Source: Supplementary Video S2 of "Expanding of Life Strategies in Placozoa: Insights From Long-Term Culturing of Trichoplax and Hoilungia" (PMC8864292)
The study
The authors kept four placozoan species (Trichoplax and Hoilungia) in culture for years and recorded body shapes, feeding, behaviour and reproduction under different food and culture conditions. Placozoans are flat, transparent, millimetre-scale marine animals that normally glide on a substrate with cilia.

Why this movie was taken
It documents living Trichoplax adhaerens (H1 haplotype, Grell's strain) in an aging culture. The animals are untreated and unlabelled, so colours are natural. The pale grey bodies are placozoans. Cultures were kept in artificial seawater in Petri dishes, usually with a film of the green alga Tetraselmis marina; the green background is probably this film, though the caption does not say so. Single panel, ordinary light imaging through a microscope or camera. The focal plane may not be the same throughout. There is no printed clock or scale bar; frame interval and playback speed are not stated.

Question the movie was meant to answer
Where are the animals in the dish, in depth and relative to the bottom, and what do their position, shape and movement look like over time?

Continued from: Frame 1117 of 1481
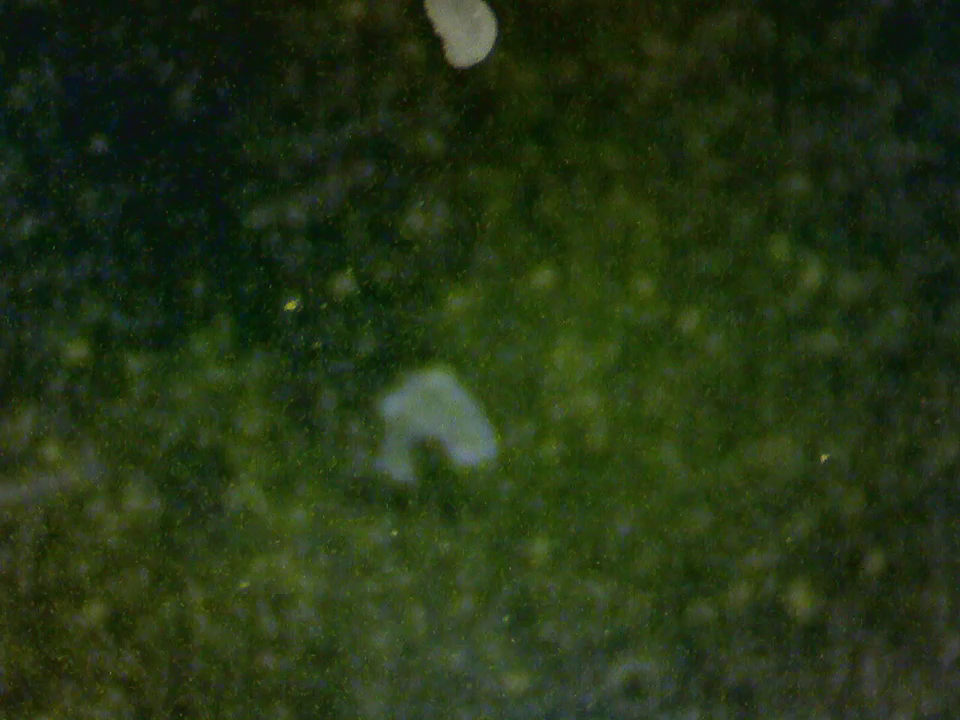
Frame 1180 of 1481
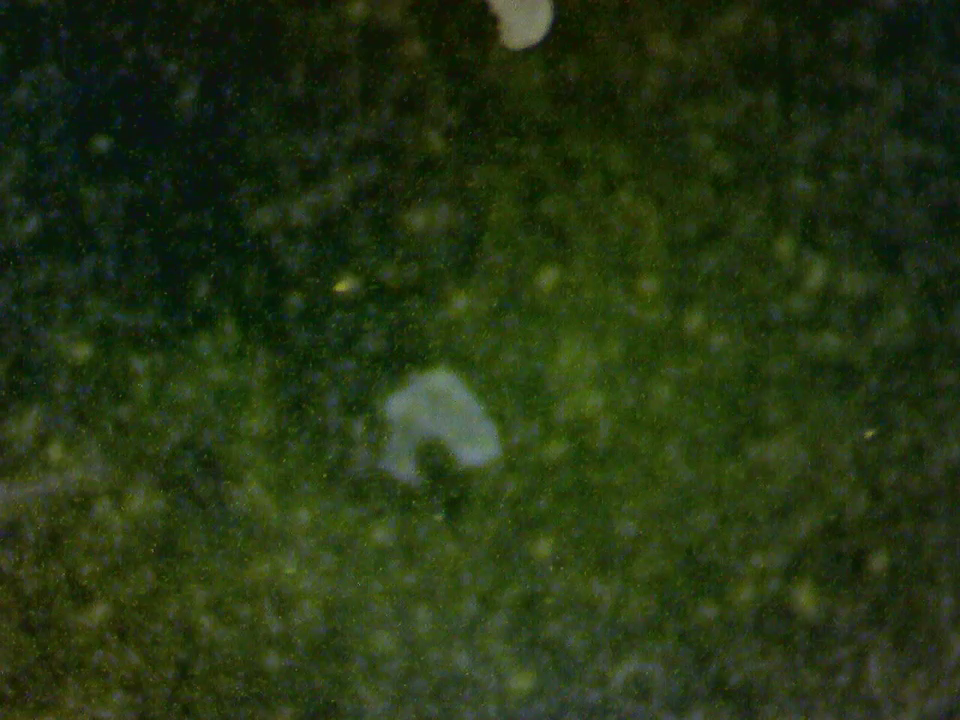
The upper Trichoplax is still being carried farther out of view, and the shear suggested last time persists. Its visible rounded end travels nearly as far as the closest large sharp speck, while specks nearer the lower animal's far side lag by roughly a fifth. A layer moving at different speeds explains this without ciliary gliding. The stop-and-go advance is also shared, but repeated video frames could produce the same short pauses, so shared direction and distance are stronger evidence. The flank beside the rounded end stays drawn in for as long as it remains visible, so the contraction or fold there is probably still held.

The lower animal and the film take a small sideways step together late in the interval, just as the film begins to look crisper. A change of focus toward the bottom, shifting the field with it, probably causes both, so the animal has not glided. The flared tip of its thin lobe becomes easier to see at the same time; that is probably better focus, since the outline was steady while the focus was steady. The lobes remain joined by a broad bridge of tissue, with no fission.

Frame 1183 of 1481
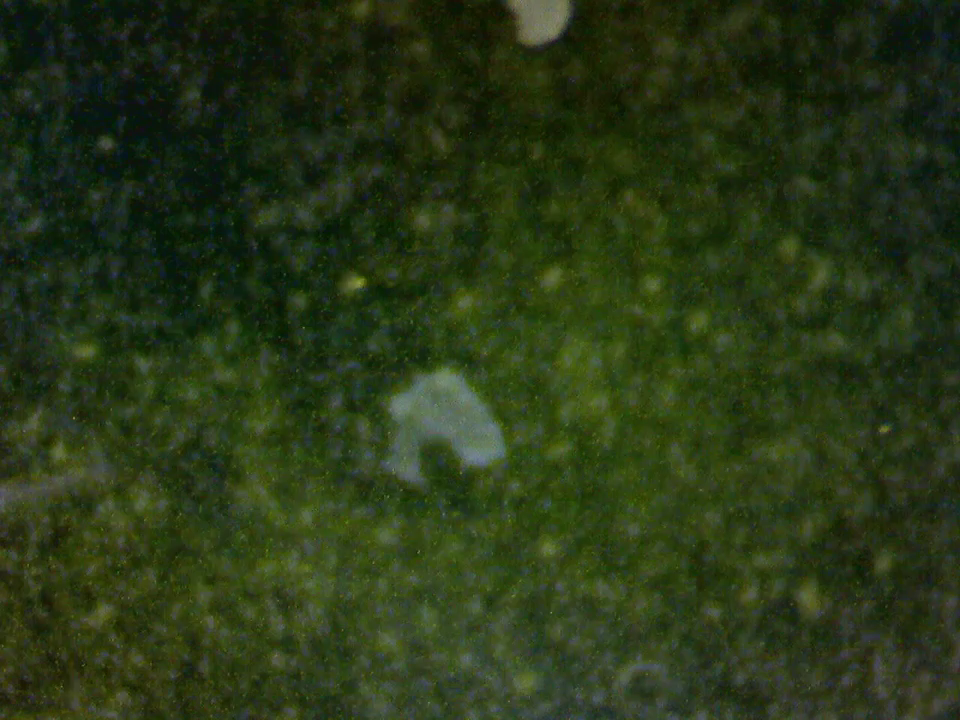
Both animals are being shifted together over an interval too short to show behaviour of their own. The lower Trichoplax and the film step in the same direction while the film's texture sharpens, continuing the sideways shift that began with the change of focus, so the animal has not glided. The upper Trichoplax and the sharp specks on either side of the lower animal go about three to five times as far along nearly the same course. After subtracting the shared step, their layer still slides over the bottom at much the pace it had before, consistent with a surface raft or moving water. No jolt is needed to explain it. The plate and specks move almost equally, so ciliary gliding is not needed either.

The lower animal's notch looks slightly squarer and its thin lobe fuller, but both appear as the film comes into better focus, so they are probably details emerging from blur and not a contraction. The tissue bridge remains intact.

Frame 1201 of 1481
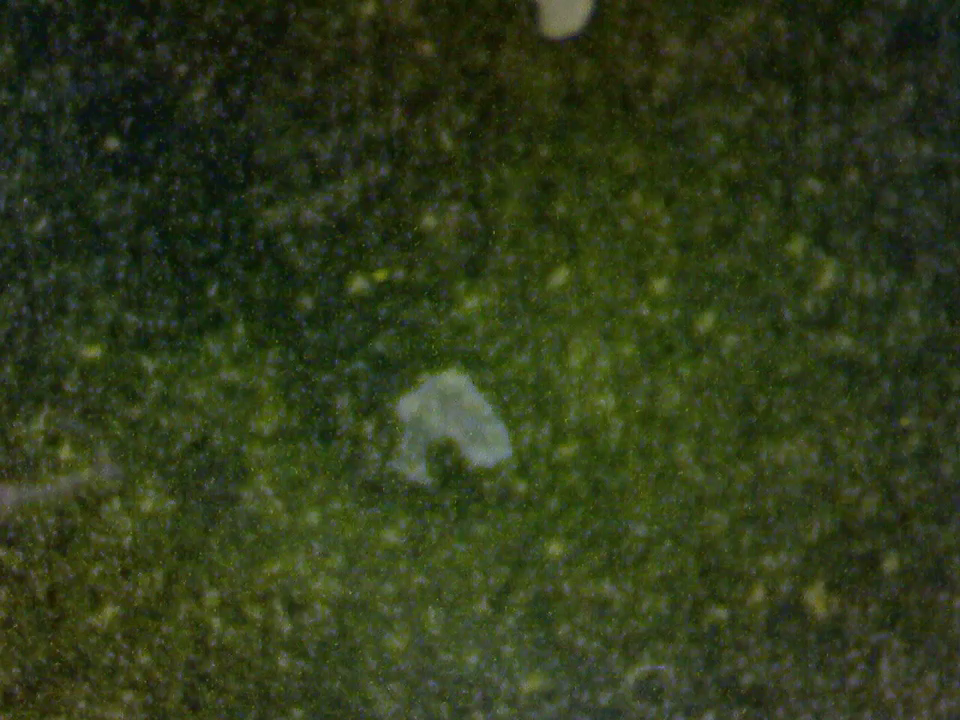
The lower Trichoplax is holding its place and shape while the layer above slides past. The animal and the film take the same small sideways step, again as the view refocuses toward the film, so the animal has not glided. The upper Trichoplax and the speck near the lower animal go about three times as far, slanting the same way and farther out of view, so the upper plate is still a passenger. All of this comes as one late jump after a still stretch; repeated video frames could produce that timing, so I read nothing into the pause.

The lower animal's rim and the film's grain become crisper together, fitting a shared depth near the bottom, though a refresh of the video compression could do the same. Its notch and flared thin lobe remain, which makes the flare more credible, and broad tissue still joins the lobes. Faint mottling in its body is probably algae seen through the thin plate, but could be video noise; it does not show feeding.

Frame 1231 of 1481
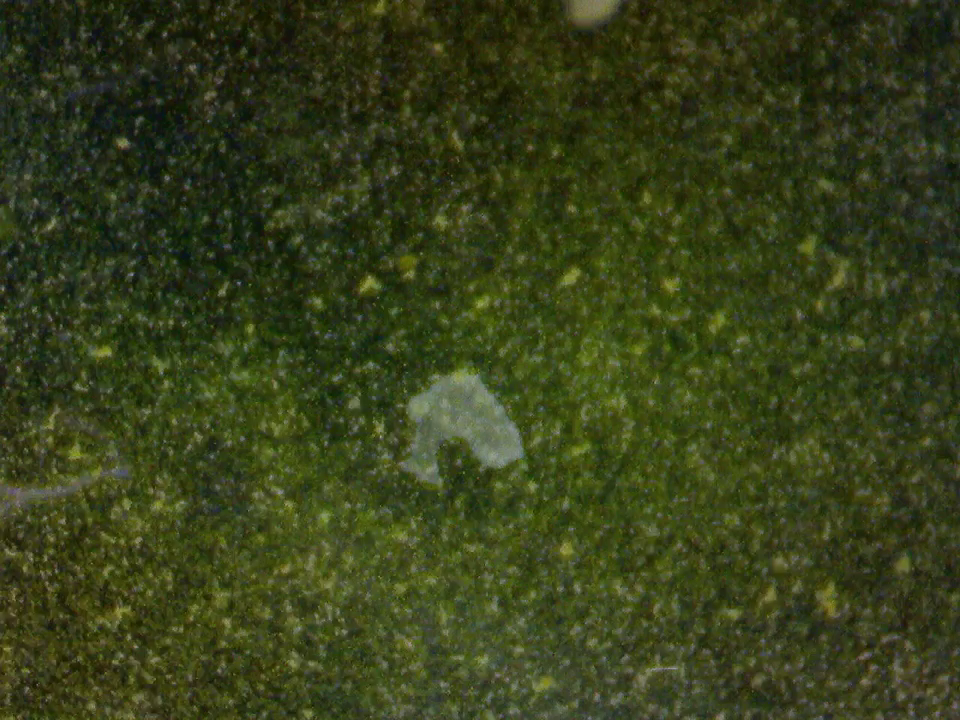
The two Trichoplax occupy different depths, and a late refocus now shows this directly. As the algal film becomes grainy-sharp, the lower animal's rim sharpens with it, while the upper animal and the bright speck near the lower one blur together. The lower Trichoplax therefore lies at or very near the film. The upper one shares a separate layer, presumably above, though focus cannot show whether that is the water surface.

In sharper view, the lower animal's notch has steeper sides and its thin lobe still ends in a small flare. That makes the flare a real feature of the plate, and the softer notch seen before was probably blur. Broad tissue still joins the lobes, and nothing shows feeding or fission.

The lower animal and film again step together as the focus moves, while the upper animal and speck shift more than twice as far the same way. What remains after subtracting the film's step is similar to the layer's advance before, so drift has probably continued, though parallax during refocusing could contribute.

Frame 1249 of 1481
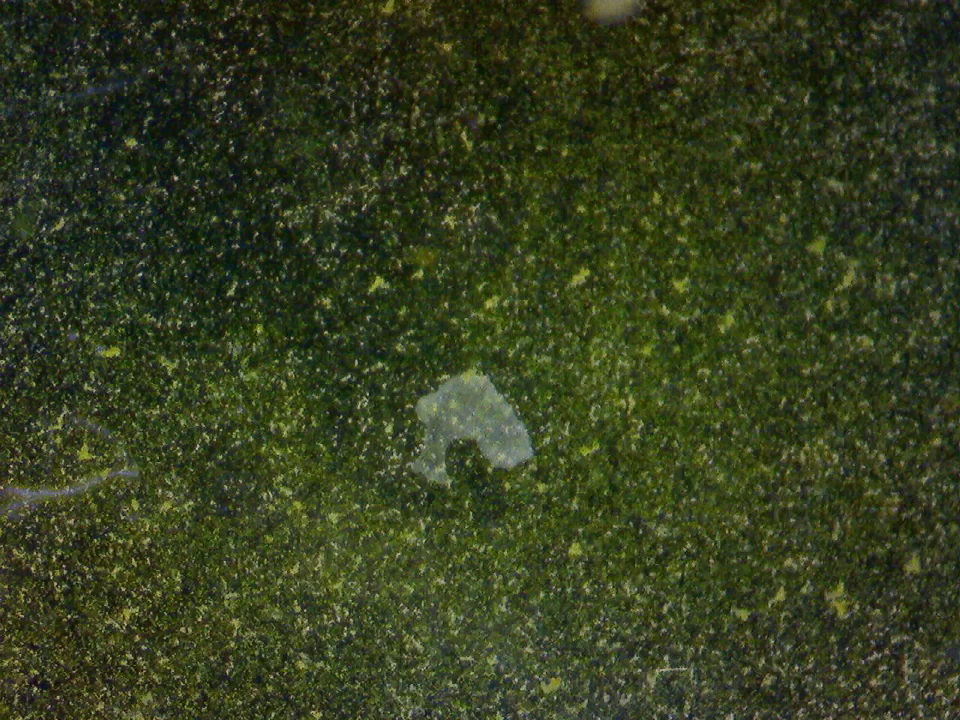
The lower Trichoplax rests over algae that can now be seen through its plate. As focus drops further toward the bottom, late in the interval, the film resolves into fine grains. Similar grains appear crisply inside the animal's outline, so the mottling I said might be video noise is more likely algae beneath the transparent tissue, although some could lie on or within the plate. From other work, its lower-epithelium gland and lipophil cells digest algae in that space. However, the film under the body is not visibly cleared, so feeding remains unshown.

The animal keeps its notch, flared thin lobe and broad tissue bridge; the slightly rounder notch is no more than the refocus could produce. It steps sideways with the film, without gliding.

The upper Trichoplax and the nearby speck fade further into blur, confirming a separate layer. They shift farther than the film, the animal about twice as far, which drift or parallax could explain.

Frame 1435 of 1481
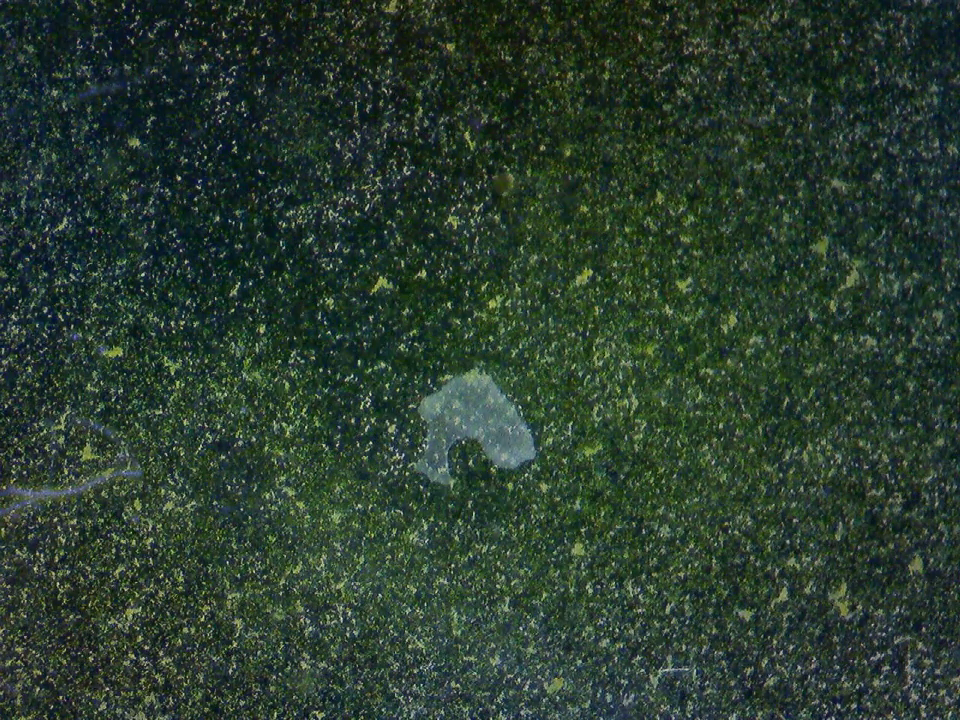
The lower Trichoplax stays parked on the algal film with its plate nearly still. The small step it takes is shared with the film, so it has not glided. Its sharper rim, notch, flared thin lobe and broad tissue bridge keep essentially one outline once in focus. Rim contraction is therefore slight here, and fission is not advancing. In other work, placozoans pause over algae while lower-epithelium cells secrete digestive contents. This stillness fits such a pause, but simple rest would look the same. The grains seen through the body persist and the film beneath is not visibly cleared, so feeding remains unshown.

The upper Trichoplax leaves the view early, still blurred. The dim speck that seems to share its layer moves in the same general direction, and keeps going later while the film stays comparably sharp. That makes real drift of the layer likelier than the refocusing parallax I allowed for, and the animal was probably carried out with it.

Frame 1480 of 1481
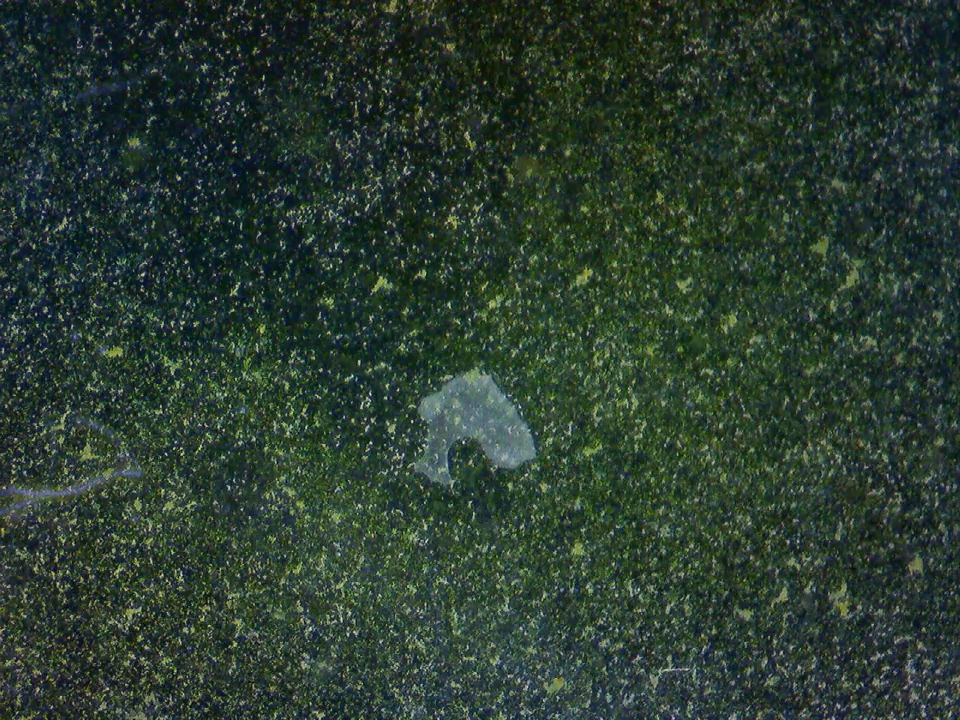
The lower Trichoplax ends the movie parked on the algal film, with no detectable gliding or rim contraction. Its notch, flared thin lobe and broad tissue bridge keep their outline and their place among the surrounding algal clumps, so nothing progresses toward fission. Its lower-epithelium cilia may be idle or simply producing no net pull; neither can be seen here.

The dim speck above the film keeps drifting obliquely while the film stays in place and comparably sharp. This further supports real movement of the upper layer, and so passive transport of the animal that left.

I said no clearing was visible, but that needs a caveat: the film inside and just beyond the notch looks darker and sparser in grains. Lower-epithelium digestion there earlier could explain it, though the plate's shadow or patchy algal growth would look similar. The patch does not grow and grains still show through the body, so feeding remains unproven.

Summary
Trichoplax is a thin epithelial plate. In other work, lower-epithelium cilia drive its gliding, gland and lipophil cells digest algae beneath it (PMC4558020), and contractile epithelial cells, perhaps with fiber cells, change its outline. Here two animals occupied separate layers, and neither showed clear gliding. No clock is given, so times are frames.

From frame 1 to about 1201, the upper animal travelled much as nearby specks did, over a film that stayed put until about 1159, when film and lower animal began shifting together as the view was refocused. It was therefore mostly carried. Rotation and shear of the layer explain most mismatches, but between about 343 and 898 it lagged specks by a tenth to a quarter, which drag or weak gliding could explain. Its margin reshaped slowly and reversibly: a flank drew into a bay by 343, held it until about 469, relaxed by 595–979 as the body became a teardrop, and bent again by 1117. It left view soon after 1300.

The lower animal kept its place on the film throughout, and its notch and lobes held one outline. Refocusing from 1231 showed its plate lying at the film, with grains visible through it. Its notch never divided it, and feeding was not shown.

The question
The movie answers this partly. Relative depth is clear: one Trichoplax is sharp while the film is blurred (frames 1–979), and the other sharpens with the film as focus moves to it (1231–1480). The lower animal is thus at or very near the film, presumably the dish bottom. The upper one is off it, probably hanging at the water surface, but no frame shows that surface or measures the height.

Movement is fairly clear. The upper animal drifts with its layer while changing outline (1, 343, 979), and the lower stays put without measurable change (1–1141). In another movie of the same study, an animal crosses a stationary algal film while changing shape, which neither animal does here. Two animals cannot show what aging cultures do generally.

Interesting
First, the upper animal reshapes repeatedly without detectable gliding. Contraction may therefore continue without ciliary traction on a firm substrate. I am confident of the reshaping, less so of the mechanism, since folding could look similar. Side-view imaging, with calcium and ciliary-beat recording in floating and attached animals, would test it.

Second, the film in and just beyond the lower animal's notch is darker and sparser in grains (1480), and was already dark at the start. Digestion before the movie is possible, but confidence is low because shadow or patchy growth would also fit. Time-lapse of algal autofluorescence before, during and after the animal's visit could separate these.

Third, the floating plate looks more opaque and changes outline, whereas the one on the film holds its shape and is thin enough to show grains. Attachment may flatten and quiet the epithelium, or the animals may differ in thickness or nutrition. Confidence is low, because focus, lighting and background differ. Measuring thickness and contraction in the same animals before and after settling would test it.

